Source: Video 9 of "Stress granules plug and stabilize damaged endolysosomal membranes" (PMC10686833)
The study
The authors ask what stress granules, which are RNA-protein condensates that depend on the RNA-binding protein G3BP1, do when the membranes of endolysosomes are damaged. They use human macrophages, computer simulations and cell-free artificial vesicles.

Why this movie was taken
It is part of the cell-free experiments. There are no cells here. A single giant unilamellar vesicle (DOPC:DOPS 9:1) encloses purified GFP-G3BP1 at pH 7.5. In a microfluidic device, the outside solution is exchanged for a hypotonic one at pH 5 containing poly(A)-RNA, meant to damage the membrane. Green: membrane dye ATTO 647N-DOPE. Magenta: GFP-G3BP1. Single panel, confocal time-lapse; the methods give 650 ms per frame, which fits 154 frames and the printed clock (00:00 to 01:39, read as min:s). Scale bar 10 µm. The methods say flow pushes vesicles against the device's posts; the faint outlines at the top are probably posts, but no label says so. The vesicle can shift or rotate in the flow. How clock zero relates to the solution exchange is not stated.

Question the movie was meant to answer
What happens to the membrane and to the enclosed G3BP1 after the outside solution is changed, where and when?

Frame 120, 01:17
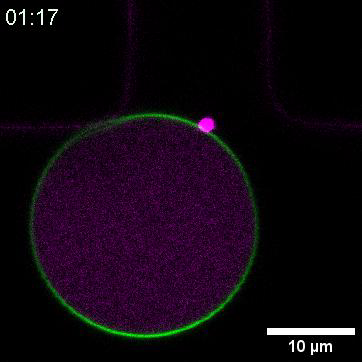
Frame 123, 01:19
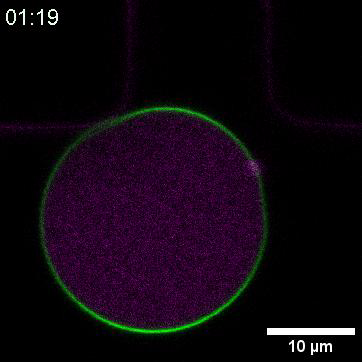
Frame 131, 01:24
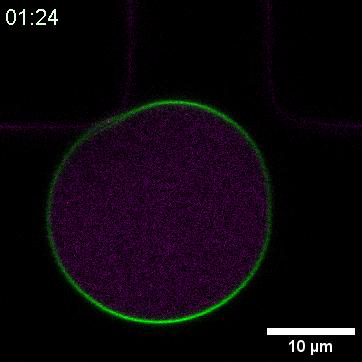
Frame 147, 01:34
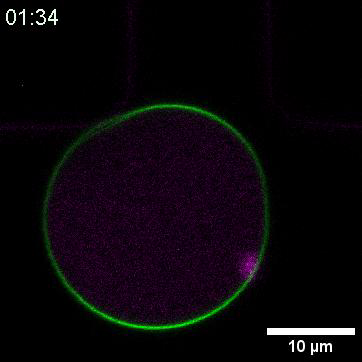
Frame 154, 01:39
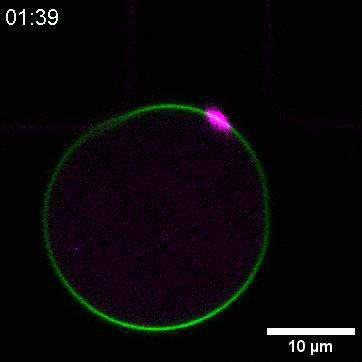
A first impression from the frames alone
Lumen and post outlines lose GFP-channel signal almost together, while the condensate stays intensely bright. Seen: the evenly spread lumenal GFP-G3BP1 signal falls to about a fifth of its start by 99 s, fastest after about 77 s. The post outlines, which lie outside the vesicle, fade alongside it. The membrane dye hardly changes, and the condensate is still extremely bright in the last frame. Known: EGFP dims reversibly in acid, with a pKa near 6. Inference: a loss shared by the whole GFP channel should also dim the condensate, although display saturation and growth could hide this. If the outlines are GFP protein stuck to the posts, they could act as an unplanned external pH sensor. The lumen would then be following the outside pH closely, as expected if protons cross through a pore or leaky bilayer. Much of the apparent leakage would be acidification, with RNA still largely excluded, because no condensation fills the lumen. This would separate proton entry from RNA and protein exchange.

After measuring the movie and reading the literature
Vesicle interior and outside posts dim together
In one artificial vesicle, the green-protein glow inside and the faint glow on the device posts outside both start fading faster at about 77 seconds, so some of the apparent protein loss might be acid dimming the fluorescent tag, but this movie cannot prove it.

The test that would decide this, restoring pH 7.5 or using an acid-insensitive tag, cannot be run on a published movie. What follows concerns one vesicle.

Seen: lumenal GFP-G3BP1 signal falls to about 22% while the membrane dye stays within 6%. The faint outlines of the posts, outside the vesicle, fall to about a third. Both bend downward together: 77.6 s for the lumen and 77.0 s for the posts, in 3 of 3 walls within 76-80 s. But they do not run in parallel. Before 77 s the posts were flat while the lumen kept falling, and afterwards the posts fell to 0.48 and the lumen to 0.38. Compression, drift and detector gain do not explain this. The condensate is saturated and moves out of focus, so its brightness says nothing.

Untested: the cause. Acid is plausible. EGFP dims in acid, and HEPES would delay and then accelerate the drop. Protons crossing an intact bilayer would need hours at a typical permeability, so a pore would be the route. Yet a growing leak of protein fits the lumen as well or slightly better (AIC -342 against -339). The paper shows a micrometre-scale gap for this vesicle, and a pore of 1-2 µm radius would leak G3BP1 at 1.7-3.5% per second. The steepest loss would need a 4 µm pore and no plume is seen late, but flow or dim GFP could hide one. My earlier comparison event at frame 27 mostly vanished once the vesicle edge was masked, leaving only frame 2 as a clear ejection. A fall in laser power remains possible if the posts include a reflection. That the posts carry GFP is inferred from a washing step.

Repeat: 0 of 2 other movies. In Video 11 the FITC lumen fades but the posts do not, near the display floor. Post outlines in Fig. 2f look dimmer at 11 s, by eye only.

The paper draws and shows a paler lumen without plotting it. The ambiguity between acid dimming and cargo loss is known from secretory granules (PMC4474633). What is left is a coincident onset in one vesicle, a caution against reading lumen brightness as leakage. RNA exclusion is unsupported, as RNA was unlabelled.

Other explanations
1. Protein leakage through a growing pore plus uptake by the condensate, with a separate cause for the posts: about 30%. For: fits the lumen slightly best; micrometre pore. Against: needs a pore radius of 1.4, 1.9 and 4.3 µm for 2.5, 3.3 and 7.4%/s at an assumed D = 40 µm2/s; posts fade too; no late plume seen. Storing all the late loss in the condensate needs about 280- to 470-fold enrichment, so it can hold some, probably not all.
2. Drop in 488-nm light or collection after 77 s: about 15%. For: common onset; noise cannot separate it from pH. Against: log-log slope 0.78, not 1. A display offset would make the dimmer posts fall more, not less. An unfading reflection at the posts, if collected separately, could still rescue it.
3. Mixture with no dominant cause: about 10%.
4. Photobleaching alone, focus drift or JPEG: about 5% together. Loss accelerates, posts plateau, position and area are stable.
RNA 'largely excluded': not testable, RNA is unlabelled; absence of lumenal droplets also fits low G3BP1.

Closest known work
PMC4474633 (opened, passages): nearest for the caution. EGFP is pH sensitive, 2-3-fold brighter when acidic organelles are neutralised, and pH changes and cargo release both alter the signal. Differs: secretory granules in cells.
PMC9279353 (opened, passages): nearest for the method. Proton entry into single DOPC:DOPG vesicles read inside and outside with a pH dye. Differs: intact bilayer, true pH dye, no pore or condensate.
PMC10686833 (source, opened): same vesicle; shows the dimming, does not analyse it or the posts.
PMC12535197 (opened, passages): GFP pH dependence, background.
PMC10539446, PMC9620405: search results only, not opened.
Left as new: the coincident 77-s onset in lumen and posts of one vesicle, cause untested.

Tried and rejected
Detector-gain fall: rejected by noise. One common factor for lumen and posts: slope 0.78 +/- 0.03, rejected unless the posts hold a fixed reflection. JPEG origin: rejected by simulation. Drift: no matching change. Kinetic separation of acid from leak: tried, failed. Condensate brightness: abandoned, saturated and out of plane. Lumen sectors: nearly constant, uninformative because mixing is fast. Correlated flicker: late lumen-post 0.13-0.29, post-post -0.10 to -0.02, too weak to use. Fixed-window haze caught the vesicle edge: frame 27 reads 18 there but only 1.2 once the vesicle is masked, so only frame 2 is a clear ejection control. Passive permeation: the number printed in a check had a unit error; corrected in a check to 2.3 µM/s.

